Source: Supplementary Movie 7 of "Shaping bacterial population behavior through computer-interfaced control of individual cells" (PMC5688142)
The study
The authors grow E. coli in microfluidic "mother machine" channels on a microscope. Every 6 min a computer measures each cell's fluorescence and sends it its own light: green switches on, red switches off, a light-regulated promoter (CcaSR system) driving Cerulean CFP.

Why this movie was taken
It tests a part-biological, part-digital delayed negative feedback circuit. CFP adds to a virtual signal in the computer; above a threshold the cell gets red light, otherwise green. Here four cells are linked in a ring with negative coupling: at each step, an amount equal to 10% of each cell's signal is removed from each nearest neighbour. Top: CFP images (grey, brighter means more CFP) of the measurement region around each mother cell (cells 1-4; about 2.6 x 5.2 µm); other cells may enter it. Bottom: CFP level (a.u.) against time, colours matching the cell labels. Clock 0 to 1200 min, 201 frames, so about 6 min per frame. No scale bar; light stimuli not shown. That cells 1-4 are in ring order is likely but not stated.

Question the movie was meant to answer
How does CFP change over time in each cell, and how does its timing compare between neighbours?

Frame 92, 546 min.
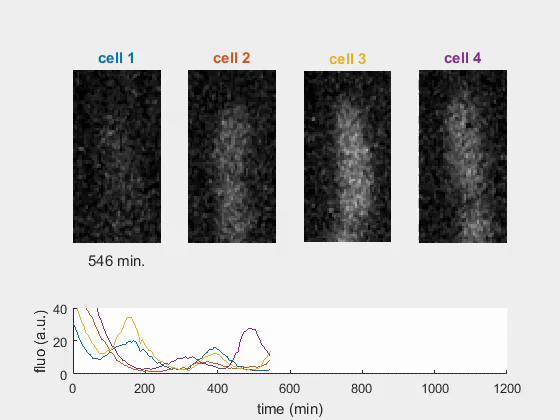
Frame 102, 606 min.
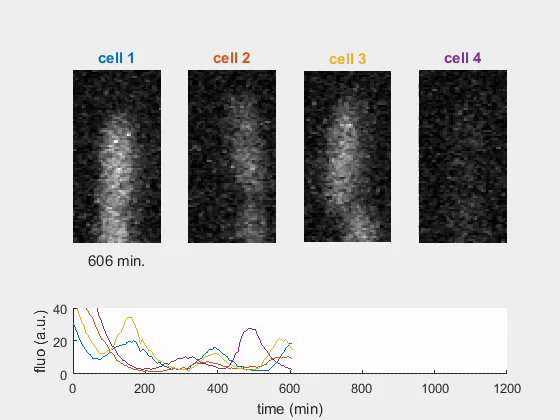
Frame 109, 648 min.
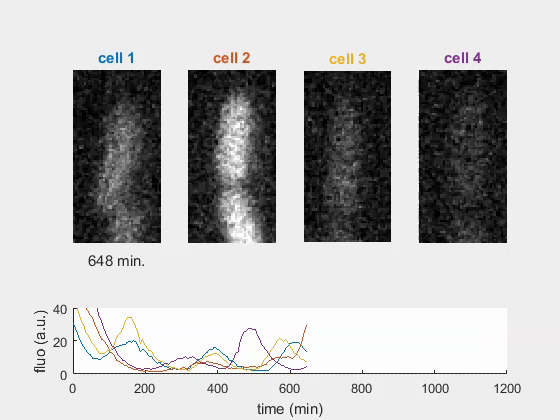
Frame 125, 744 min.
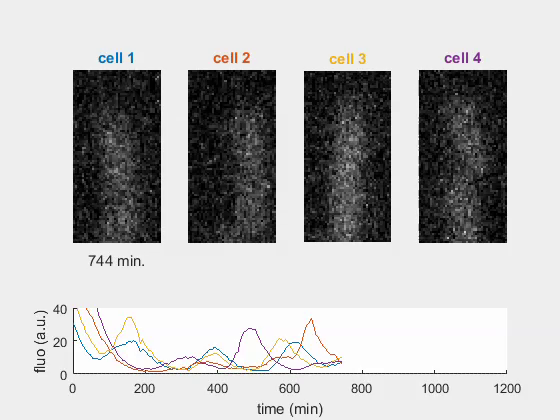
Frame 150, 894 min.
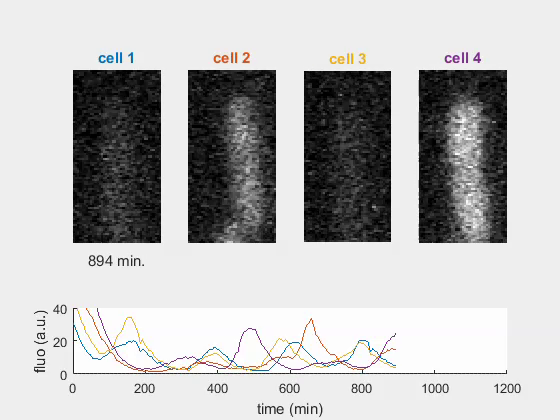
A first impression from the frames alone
An aborted pulse in cell 4 brings the 2-4 pair back into step. Cell 4 rises from about 2.5 a.u., stalls at about 6-7 and sinks again, while its preceding and following pulses reach about 28 and 25. During the stall cell 2 drains a full pulse, so both are at their floor near 800 min and then rise together. Alternation is clearest from this point on. I infer that the small pulse acted as a phase reset. Low CFP in 1 and 3 around 700 min probably meant less subtraction, letting cell 4's signal cross threshold early and cut its pulse short. That would mean coupling aligns phase by sacrificing amplitude. The virtual signal is not shown, so a weak promoter response is equally possible.

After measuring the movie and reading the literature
Weak pulse came from a sluggish cell
Rebuilding the hidden computer signal suggests that one cell's small pulse came from a weak response to about two hours of "on" light, and nothing we tested shows that the small pulse is what brought it back into step with its partner.

First, what could not be tested: the light sent to cell 4, its YFP and its growth are not published for this ring. Everything below about light is rebuilt from the paper's rules, and the event is a single pulse.

The weak pulse is real. The image box and the plotted curve agree. CFP climbs from 2.3 a.u. at 612 min to about 6 by 672, creeps to 7.4 near 740 and falls to 3.6 near 804, between pulses of 27 and 24. Cell 2 drains from 30 to 2 meanwhile, and both then rise.

The paper prints the update rule, threshold and coupling matrix, so the virtual signal can be recomputed from CFP. The printed matrix matched measured production best in 16 of 16 cells across four movies, sometimes narrowly. For cell 4 it gives green from about 590 to 720 min, longer than 92% of 101 green windows. CFP had levelled off while the light was still green, and production per unit of light was 0.135, against 0.49-0.59 in three other windows of the same cell. So the pulse was small most likely because the cell responded weakly. Comparable windows occur in all four oscillator movies, and Movie 3 shows two cells differing several-fold under identical light. A failure of light to reach the cell would look the same.

The first reader was right that red light ended the pulse as neighbours 1 and 3 emptied. But overall the neighbours delayed red: without them it would have come at 666 min. And holding the light green adds at most about 1.6 units to the modelled peak, although it does disturb when cell 4 restarts, so red mattered for timing.

Whether the weak pulse brought the pair into step is less settled. Against it: the troughs of cells 2 and 4 were already 6 min apart before the pulse; an earlier weak pulse in cell 4 was not followed by alignment; simulated rings show no clear benefit of small pulses. When all responses were redrawn at random, strong alignment followed in 17% of runs with a weak cell 4, 22-24% with a stronger one, and 5-6% when cells 1 and 3 could not act on it. Shared neighbours therefore help, but they do not guarantee alignment, and an earlier replay that suggested so had reused this movie's own responses.

The paper plots and marks this pulse but does not discuss it in what I read. Alternation and variable responsiveness are already its message. What is new is small: an account of one pulse. The light log for cell 4, 588-770 min, and digitised replicate rings would settle it.

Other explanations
1. Coupling cut the pulse short and this reset the phase (the first reader): about 15% for the reset. FOR: cells 1 and 3 had signal near 0 at 702-720 min when cell 4 crossed threshold, and red does end the pulse; halving the neighbours' subtraction advances red by 12 min; with constant responses for all cells the 2-4 correlation is high in every case (0.86-1.0), so a reset is not excluded by that run. AGAINST: the neighbours' net effect was to delay red (720 min with, 666 min without subtraction); the plateau precedes red; strengthening cell 4 did not lower alignment; in 250 simulated rings the smallest-decile pulses went from a median onset difference of 6 to 12 min, though from misaligned starts 76% ended within 20 min after small pulses against 75% and 68% after larger ones, so small pulses neither help nor harm clearly. In this movie an earlier weak cell 4 window (156-312 min) was not followed by alignment.
2. Faster growth or dilution in cell 4: about 7%. Not measurable without YFP. Decay in its red periods is 0.0215, 0.0192 and 0.0178/min in those near the event (others mostly 0.016-0.021), but its fits range from 0.011 to 0.023. With dilution 0.018 production is still 0.54 of reference, a milder deficit than 0.45 at 0.0104.
3. Light not reaching cell 4: about 8%. Cannot be separated from low response; the same position responds strongly before and after.
4. Display, focus or measurement artefact: about 2%; image box and plot agree and cells 1-3 look normal in the same frames.

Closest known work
Nearest: PMC5688142, the source (opened). Same trace, circuit, half-period alternation and variable responsiveness. What is left as new: a reconstruction of the virtual signal for this one pulse, which dates its green and red periods and attributes its size to weak response.
PMC7069979 (opened, passages): computer-mediated lateral inhibition between yeast cells gives checkerboards; same digital inhibition with real cells, but steady patterns, not pulses.
PMC4022488 (opened, passages): mutually inhibiting biological-computational neuron pairs where slow noise in the period switches locking and slipping; same theme, different system.
PMC11479589 (abstract only): light synchronises and resets repressilator clocks in E. coli; external light, not cell-cell coupling.
PMC4692282 (abstract only): sources of amplitude and period noise in a synthetic gene oscillator.

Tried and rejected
- "Coupling sets timing, the cell sets amplitude" (first version of this report): withdrawn as too wide. Response also changes green duration (-0.59 to -0.82 across 4 movies), and random-response runs align strongly in only 17-24%.
- Fitted-response replay as proof that coupling aligns the pair: weakened, because it reuses this movie's responses (a check against). Its restart gap without neighbour input at dilution 0.018 (36 min) differs only modestly from the actual 18 min. Replay rms is about 2 a.u..
- Forced green at dilution 0.018 gave widely scattered restart gaps (median 114 min), so red light probably did matter for when cell 4 restarted; this goes partly for the first reader.
- Cell 2's green start at 588 min is missing in 1 of 4 rule variants; the trough timing is used instead.
- First "strong cell 4" noise test did not strengthen the cell (peak 8.0); discarded, redone in checks.
- Wrong coupling matrices as controls: worse in 16 of 16 cells, by a narrow margin in some (for example 0.58 against 0.55).
- Simulated rings use my own noise settings. The two replicate negative rings were read by eye only.

